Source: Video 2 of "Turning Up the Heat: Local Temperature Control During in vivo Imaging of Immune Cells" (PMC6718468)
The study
The authors build a 3D-printed vacuum window that holds tissue still under a microscope and senses and regulates its local temperature, and test it in living, anaesthetised mice.

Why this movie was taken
It is a proof-of-concept recording of leukocytes while the window heating is cycled on and off in 20 min intervals (setpoint 42 °C); a label in the frame gives the heat state. The inside of an abdominal skin flap of a CX3CR1-GFP/+ / NG2-DsRed mouse is imaged by confocal microscopy. According to the methods, an agarose gel with the chemoattractant MIP-2 lies between coverslip and tissue. Green: CX3CR1+ cells (monocytes, macrophages, dendritic cells). Red: NG2, pericytes, which cover arterial vessels and appear as small dots along capillaries but are absent on venous vessels. Gray: CD31 antibody, blood vessels. Single panel; printed clock 0:00:00 to 1:38:57, 165 frames, so about 36 s apart if evenly spaced. Scale bar 50 µm.

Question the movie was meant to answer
How do CX3CR1+ cells in the skin behave during heat-on and heat-off periods, and is there any difference between them?

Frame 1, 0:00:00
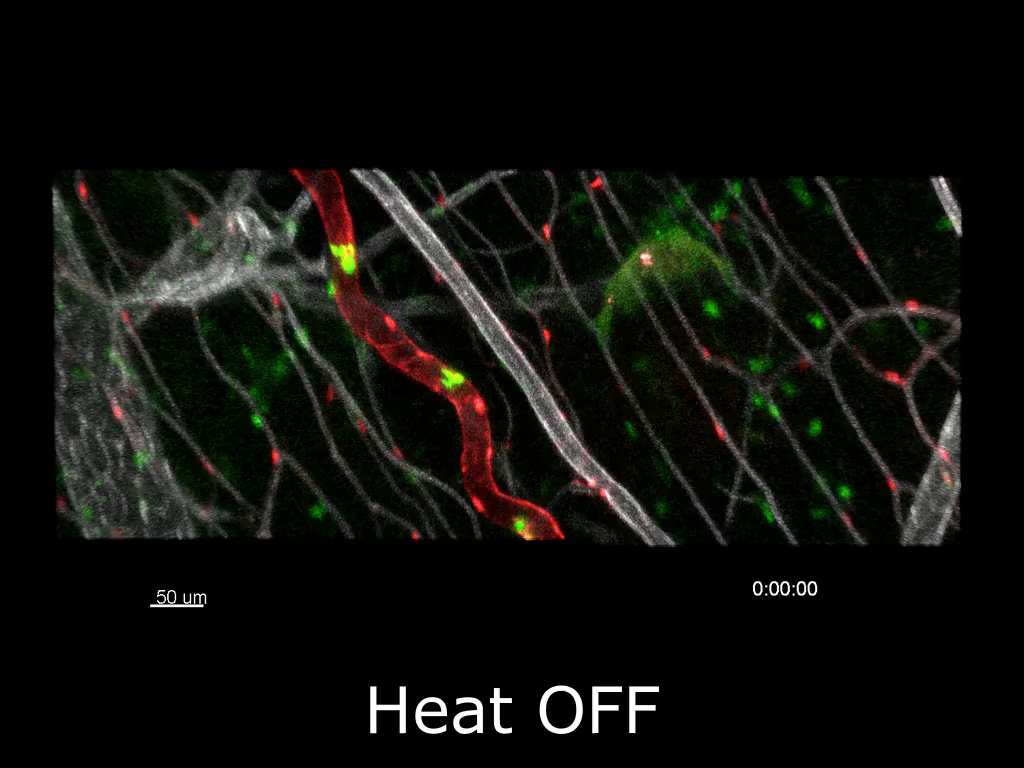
This is living mouse skin seen from its inner face, where a blood-vessel network supplies the tissue and CX3CR1+ myeloid cells patrol or reside around it. CD31 marks the endothelium. NG2+ mural cells ensheathe one winding arteriole almost continuously, but along the capillaries they appear only as scattered pericyte bodies. The wide vessels with CD31 and no NG2 coat, including the straight one beside the arteriole and the broad one with visible endothelial cell outlines, fit venules, the usual exit site for leukocytes in inflamed tissue. The long, parallel capillaries probably serve the thin skin muscle.

CX3CR1-GFP cells take at least two forms. Bright, irregular, lobed cells sit against the arteriole wall and are probably perivascular macrophages; smaller, compact cells lie between and along capillaries and could be monocytes, macrophages or dendritic cells. GFP alone cannot separate these.

Crawling depends on actin turnover, myosin activity and enzyme rates, all sensitive to temperature, and exposed skin generally cools below core temperature. Heat cycling therefore asks whether warming releases motility, with MIP-2, mainly a neutrophil attractant, as a possible added stimulus. Heating is off now, so this is the unheated starting state: the cells are dispersed without obvious clustering, and one frame cannot show whether they are moving.

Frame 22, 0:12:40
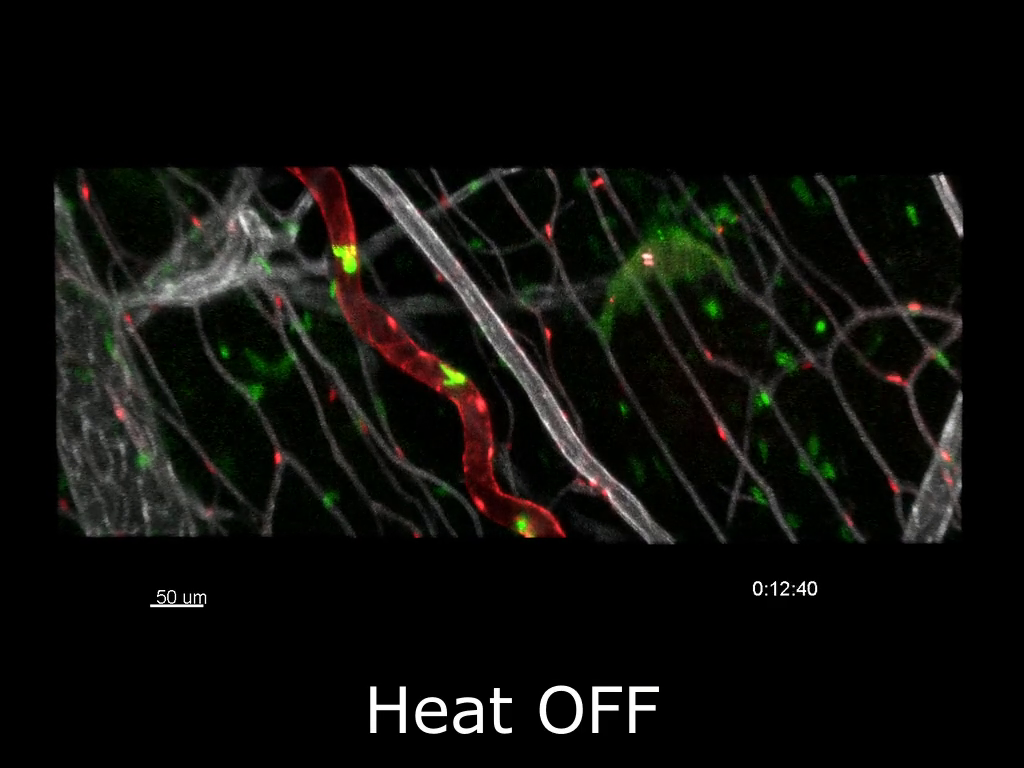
Even without heating, part of the CX3CR1+ population is already clearly motile, so cooling has not arrested it. One cell beside the straight venule crawls roughly 40 µm into the capillary field, covering most of that ground early before slowing. Between the parallel capillaries, two others travel 35-40 µm in opposite directions, turn and end side by side, while a pair at a capillary branch draws together. These quickest cells manage about 3 µm/min net; the typical cell covers about 15 µm, or 1.2 µm/min. The vessels hold their positions, so these are cell movements rather than tissue drift. Directions differ between cells, which suggests local, probing migration rather than a shared chemotactic response.

The lobed cells on the arteriole stay put and only reshape their outlines, which supports the perivascular macrophage reading: such cells typically extend and retract processes while anchored. Some interstitial cells barely move either, one merely becoming more compact. The unheated baseline is therefore mixed, real crawlers beside sessile cells, and any heat effect must be judged against it. Some cells that newly appear may simply have changed depth.

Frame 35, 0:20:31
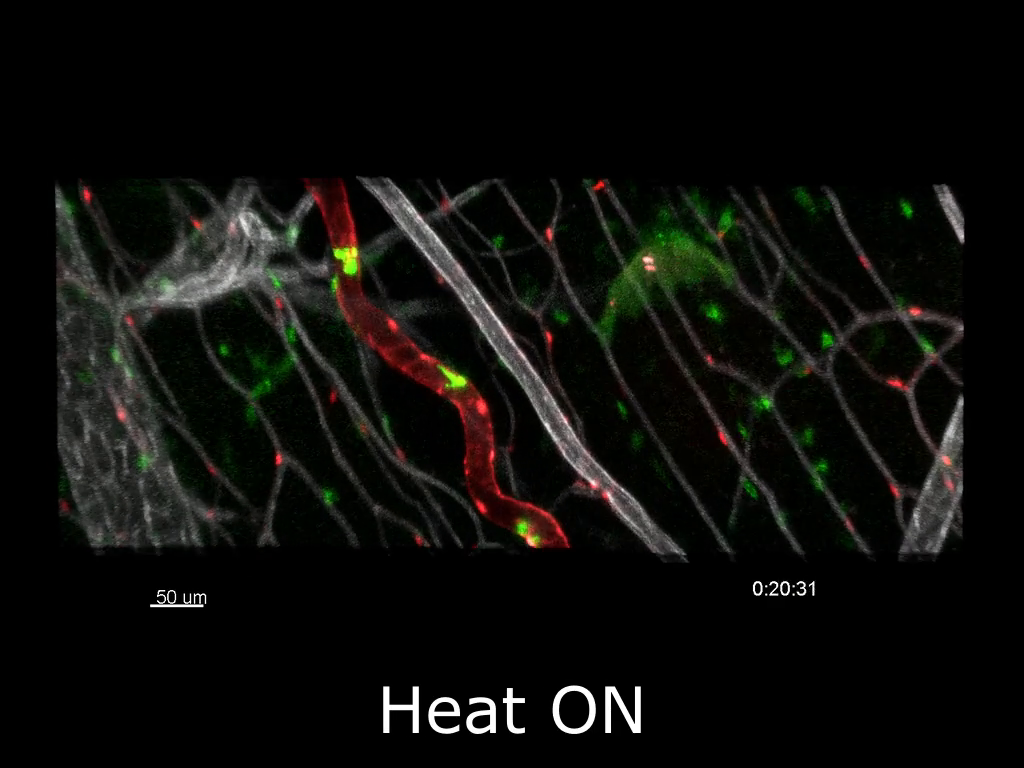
The myeloid cells keep up local surveillance to the end of the unheated period. Heating has only just come on, so almost all of this movement belongs to the baseline. In the branching capillary bed, one compact CX3CR1+ cell holds still for several minutes, then slides roughly 15 µm toward a branch point, a pause-and-go pattern, while another keeps crawling some 25 µm between the capillaries. Their neighbours shift and reshape without a common direction. A cell stretched along a capillary near the arteriole fades from view within a few minutes; it probably left the imaged depth, though a monocyte moving on inside the vessel is also possible.

The macrophage-like cells on the arteriole rearrange their lobes but remain anchored, and the arteriole itself shows no clear widening yet. A cell beside the straight venule brightens into view several minutes before the heater comes on, so heat did not recruit it. The imaged tissue shifts slightly as heating starts, perhaps through thermal expansion, so cells that newly appear just now cannot be counted as heat-induced recruitment either.

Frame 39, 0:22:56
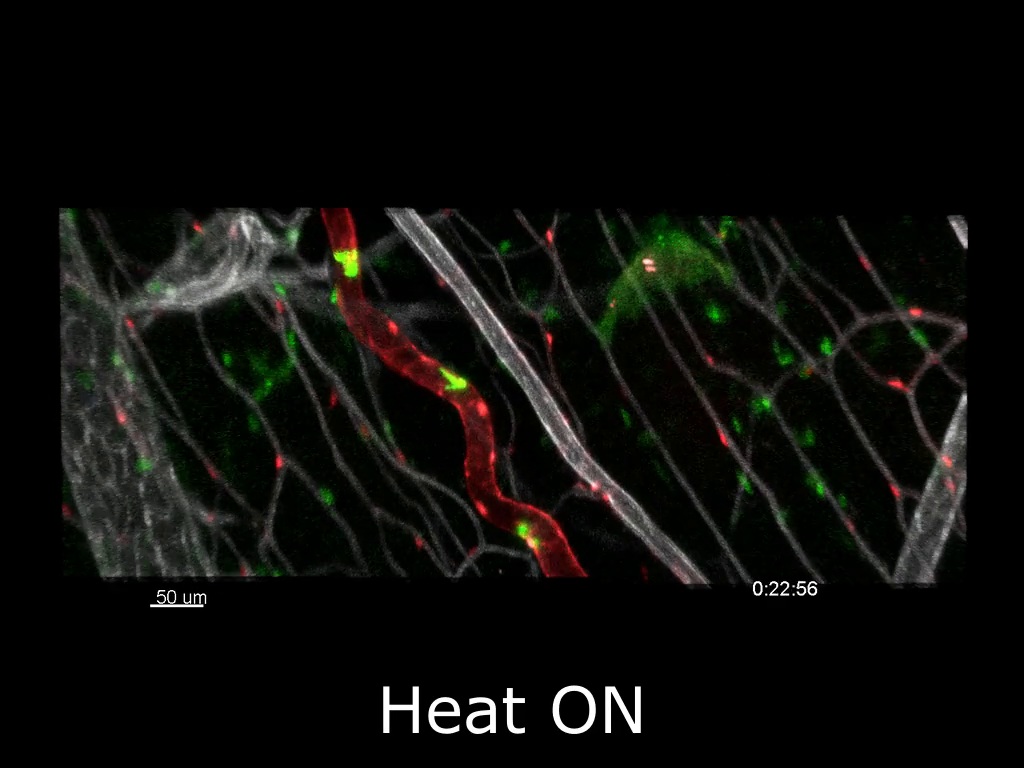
Several interstitial CX3CR1+ cells are crawling within the first two and a half minutes of heating, but only some of this is new. A compact cell beside the straight venule, which had crept along slowly before, now glides steadily about 10 µm onto a nearby capillary, next to an NG2+ pericyte. In the neighbouring capillary field, one elongated cell advances a similar distance along the vessel axis, but it simply continues the roughly 4 µm/min it already had in the last unheated minutes. A dimmer cell moves across that axis. The speeding of the first cell is what warming of actin turnover and myosin activity should produce, yet pause-and-go cells also have bursts without heat, and across the field the rise is still too small to separate from the baseline. The differing directions argue against a shared chemotactic pull.

The macrophage-like cells remain anchored to the arteriole, which has not clearly widened, so no vasodilation is evident yet. The imaged area slides over the tissue by some 25-30 µm, mostly in the first minute or so, probably from thermal expansion, but the vessel pattern stays aligned, so the cells' own movement can be judged against it.

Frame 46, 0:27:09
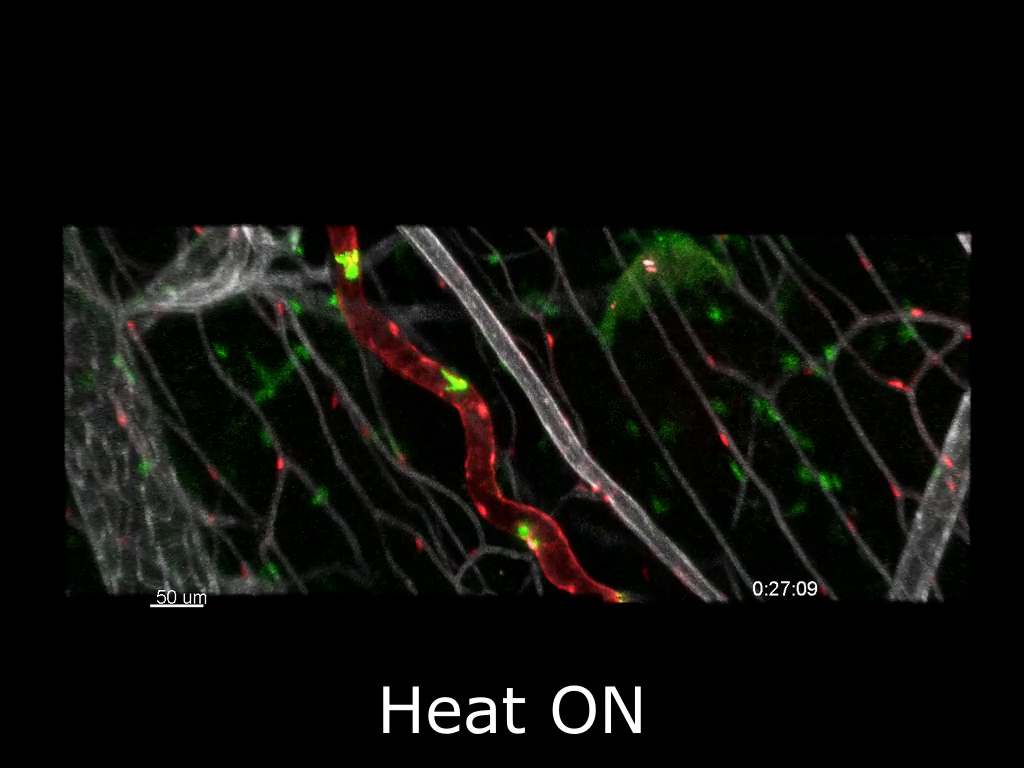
Warming now mobilises more of the interstitial CX3CR1+ cells, so the movement is more than one brief burst. About a quarter of the three-minute steps now exceed 9 µm, against about one in seven before heating. Between the capillaries nearest the arteriole, a dim compact cell moves about 15-20 µm over four minutes and comes to lie on or beside a capillary just short of a pericyte-marked branch. That is roughly 4 µm/min, consistent with faster actin turnover and myosin activity, though a single cell at this pace would not stand out from the quickest unheated crawlers; the change is that more cells reach it. A neighbour moves about 10 µm the opposite way toward the same vessel, so a shared chemotactic pull remains unlikely.

Another cell draws out into a thin strand along a capillary, probably using it as a track, although the strand could be inside the vessel. The large branched cell keeps its position while its arms change slightly, as a resident macrophage or dendritic cell would. The arteriole's macrophage-like cells stay anchored; another bright one at its lower end enters as the imaged area shifts, so it is not recruitment. The arteriole has still not clearly widened.

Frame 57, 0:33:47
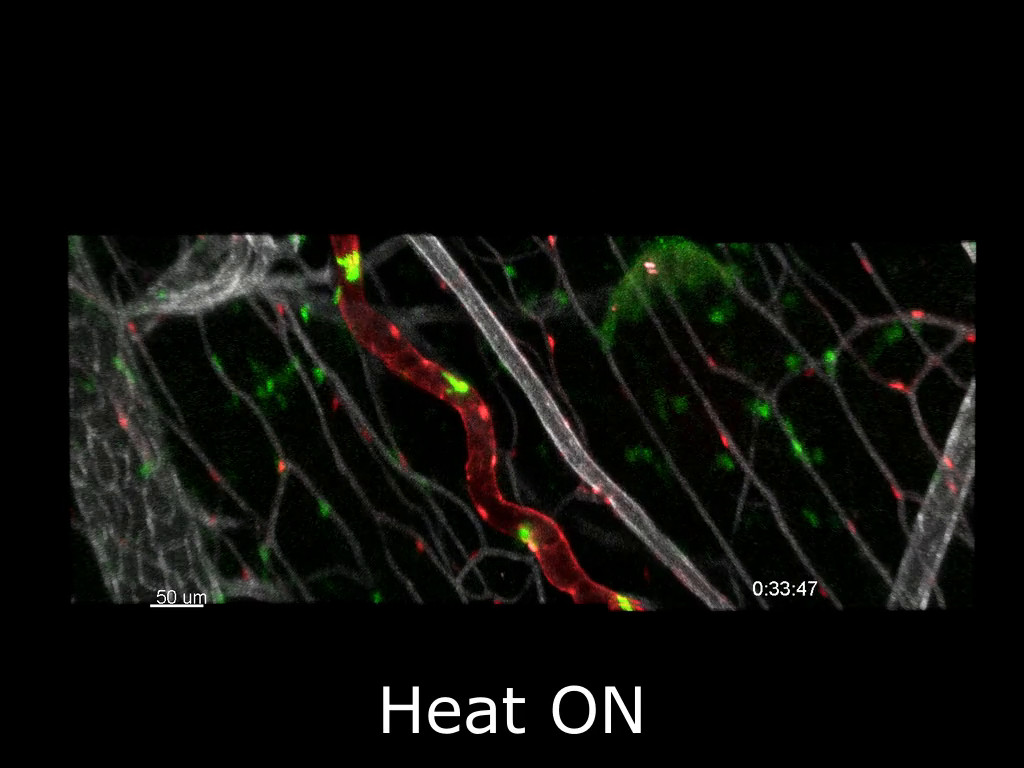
Warmed for over ten minutes, the interstitial CX3CR1+ cells now sustain longer runs, the best single-cell sign so far that heat speeds crawling. Between two capillaries near the straight venule, one cell travels roughly 55 µm in six and a half minutes to meet another coming the opposite way, and they end side by side. At more than 8 µm/min net, that outpaces the unheated runs of about 40 µm in 12 minutes, as expected if warming accelerates actin and myosin turnover; in neutrophil-like HL-60 cells, speed likewise rises with temperature from 30 to 42 °C (PMC9054779).

In the branching bed, another cell crawls some 45 µm up a capillary toward the branch and stretches into a strand, probably using the vessel as a track, although it may overlap a neighbour. A dim cell nearby goes the other way, so motility has risen without shared guidance. Many other cells still barely move, so heat lengthens the runs of the mobile ones more than it mobilises everyone.

The arteriole's macrophage-like cells remain anchored, and the vessel has not clearly widened. The large branched cell has broken into separate patches, so my resident-cell reading is less secure: it may be retracting its arms or be several overlapping cells.

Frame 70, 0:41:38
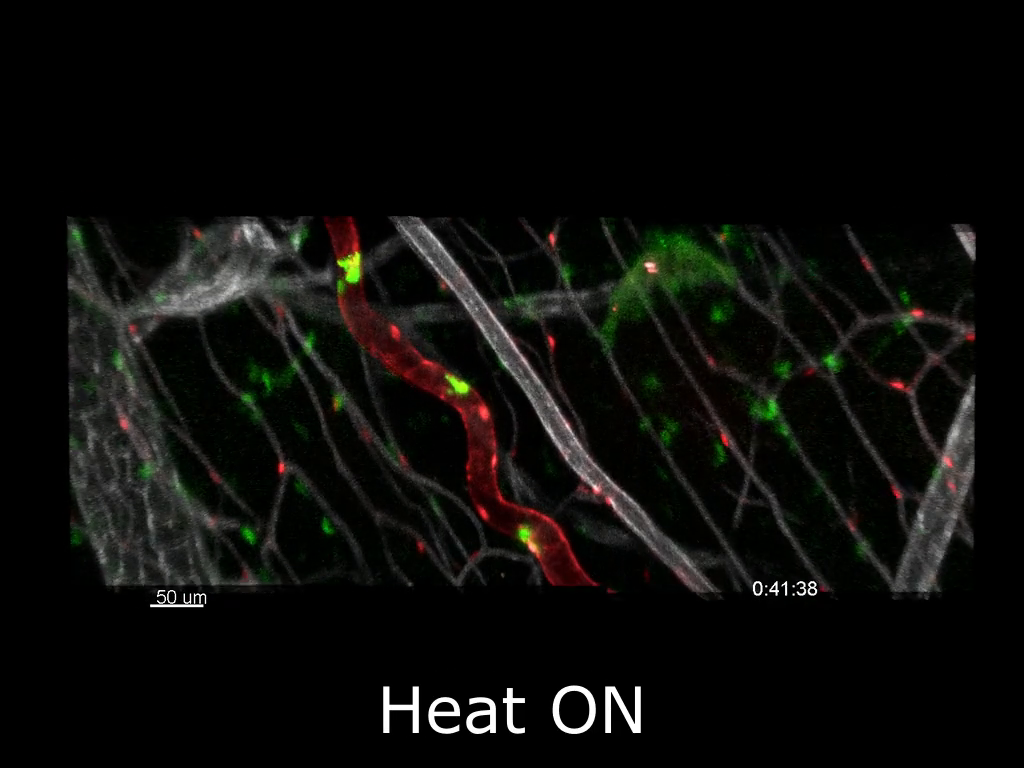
The warmed CX3CR1+ cells are still crawling steadily at the end of this heating period, so the response has lasted rather than faded after an initial burst: about a quarter of three-minute steps still exceed 9 µm. Near the straight venule, two cells approach the same capillary from opposite sides, each covering roughly 30 µm in eight minutes, and end almost touching. That is about 4 µm/min, well below the fastest earlier run and only a little above the quickest unheated cells. One of them comes from the pair that had met between the capillaries, so that contact was transient.

In the branching bed, the strand-like cell climbs the capillary to the branch and rounds up against the cell already there, suggesting a pause at a perivascular site. With no recruiting signal visible, chance meetings on shared tracks or local cues could both explain these encounters.

The arteriole's macrophage-like cells stay anchored, and the vessel has not clearly widened. A deeper NG2-negative vessel sharpens into view in the last minute as the imaged volume shifts, so the cells seen beside it are not evidence of recruitment.

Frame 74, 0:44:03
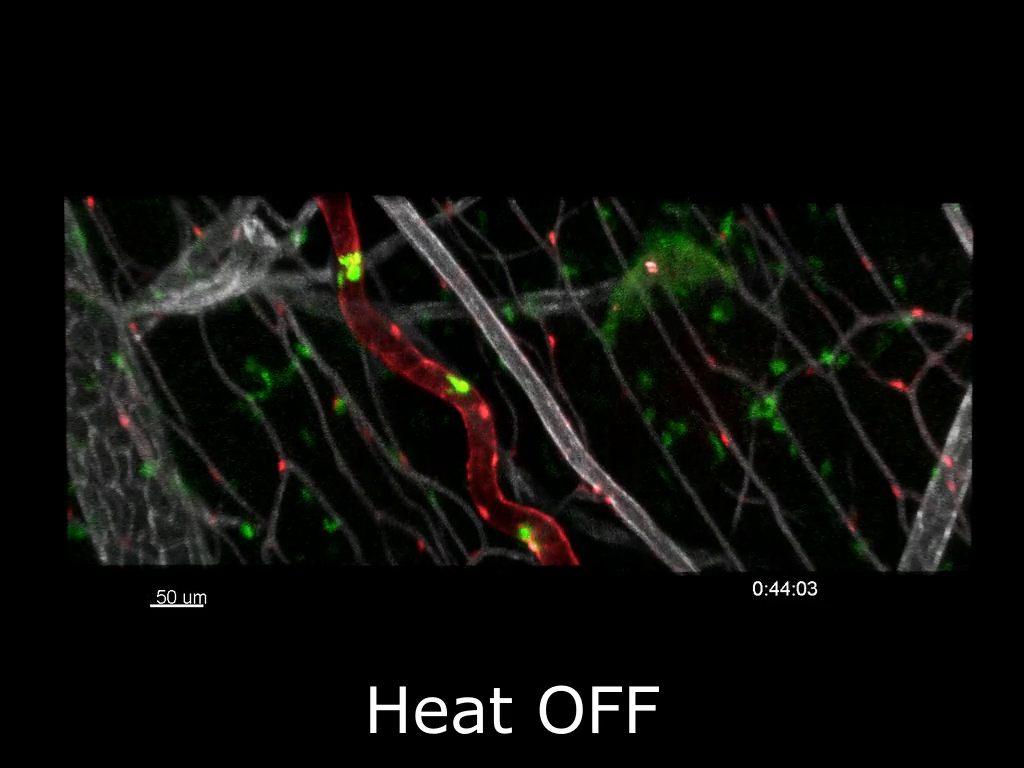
The interstitial CX3CR1+ cells keep crawling through the first two minutes after heating stops. Of two cells that had nearly met at a capillary near the straight venule, one edges about 8-10 µm along the vessel while the other splays into two lobes. Another cell, where a cross-running vessel approaches the venule, shifts a similar distance. At roughly 4 µm/min, the movers show no abrupt slowing. That is plausible because the tissue probably sheds heat gradually and actin turnover would fall with it, but the interval is too short to judge. The cells gathered at the capillary branch mostly reshape in place.

The large branched cell shows connected, curved arms again while staying put, favouring one resident cell that remodels its processes over several overlapping ones.

The imaged area slides about 20 µm over the tissue, fastest at first, probably as it contracts on cooling. GFP cells newly visible near the far capillary loop and venule may therefore reflect changed depth. The arteriole has not clearly narrowed, and its macrophage-like cells stay anchored.

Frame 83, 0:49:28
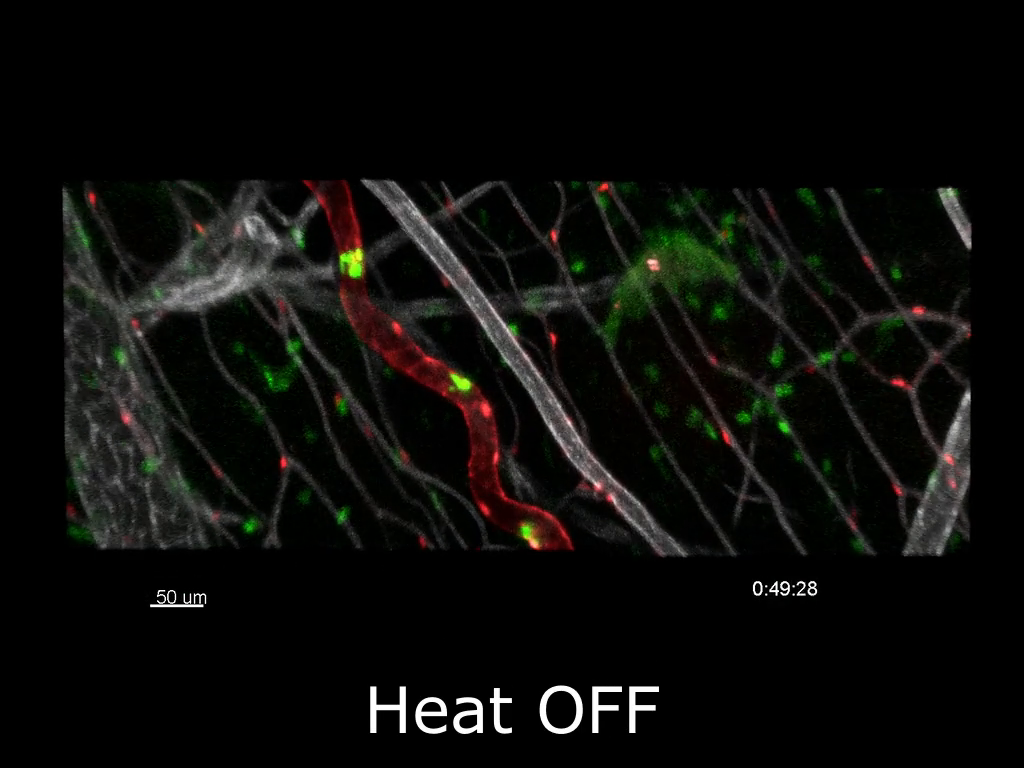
The CX3CR1+ cells are still crawling seven to eight minutes after heating stopped, now in runs of about 10-20 µm at roughly 2-3.5 µm/min. This is below the brisker warmed pace and could be the first slowing as actin and myosin turnover cool, but it remains within the unheated range. One cell moves steadily about 18 µm along the straight venule's edge, becoming compact; whether it lies inside or outside the wall is unclear.

The cluster at the capillary branch loosens into separate cells, supporting a temporary pause there rather than stable aggregation or continuing recruitment. The cells that had met near the straight venule also part: one retreats along its capillary, while another heads toward a pericyte-bearing capillary.

The large branched cell rearranges its arms into a curved form around much the same site, again favouring local surveillance. The arteriole's macrophage-like cells stay anchored, and its width shows no clear change. The imaged area drifts gradually by some 15 µm, probably with continued cooling.

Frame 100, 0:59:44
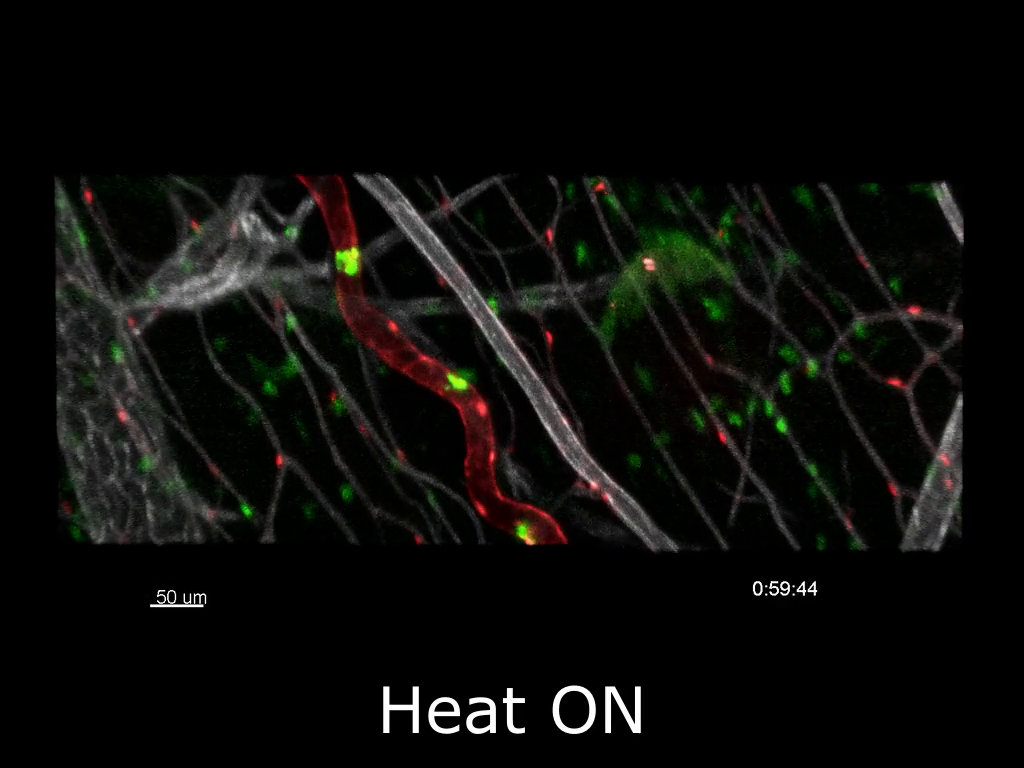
The interstitial CX3CR1+ cells have slowed through the rest of the cool-down, and most now cover little ground. Over ten minutes the typical cell I can follow ends about 3 µm from where it started, and about a third end more than 10 µm away; the longest travel is nearly 30 µm, or about 3 µm/min. Before any heating, the typical cell covered about 15 µm in a similar time. Falling actin turnover and myosin activity in cooling skin would explain slowing after heat, but motility now lies below the unheated starting level, so cooling may not be the only brake; time under anaesthesia or light exposure could add to it. Net displacement also hides pauses and turns. One cell beneath the straight venule shifts early, then almost stalls, while another works its way along a capillary on the opposite side of the arteriole.

Near the capillary branch, several cells form a loose string again, so this remains a place of repeated encounters, although exchanged identities cannot be excluded. The large branched cell breaks into fainter patches at the same site, leaving its single-cell identity open.

The arteriole's macrophage-like cells stay anchored, and its width is unchanged. Heat has only just returned, too recently to judge a response.

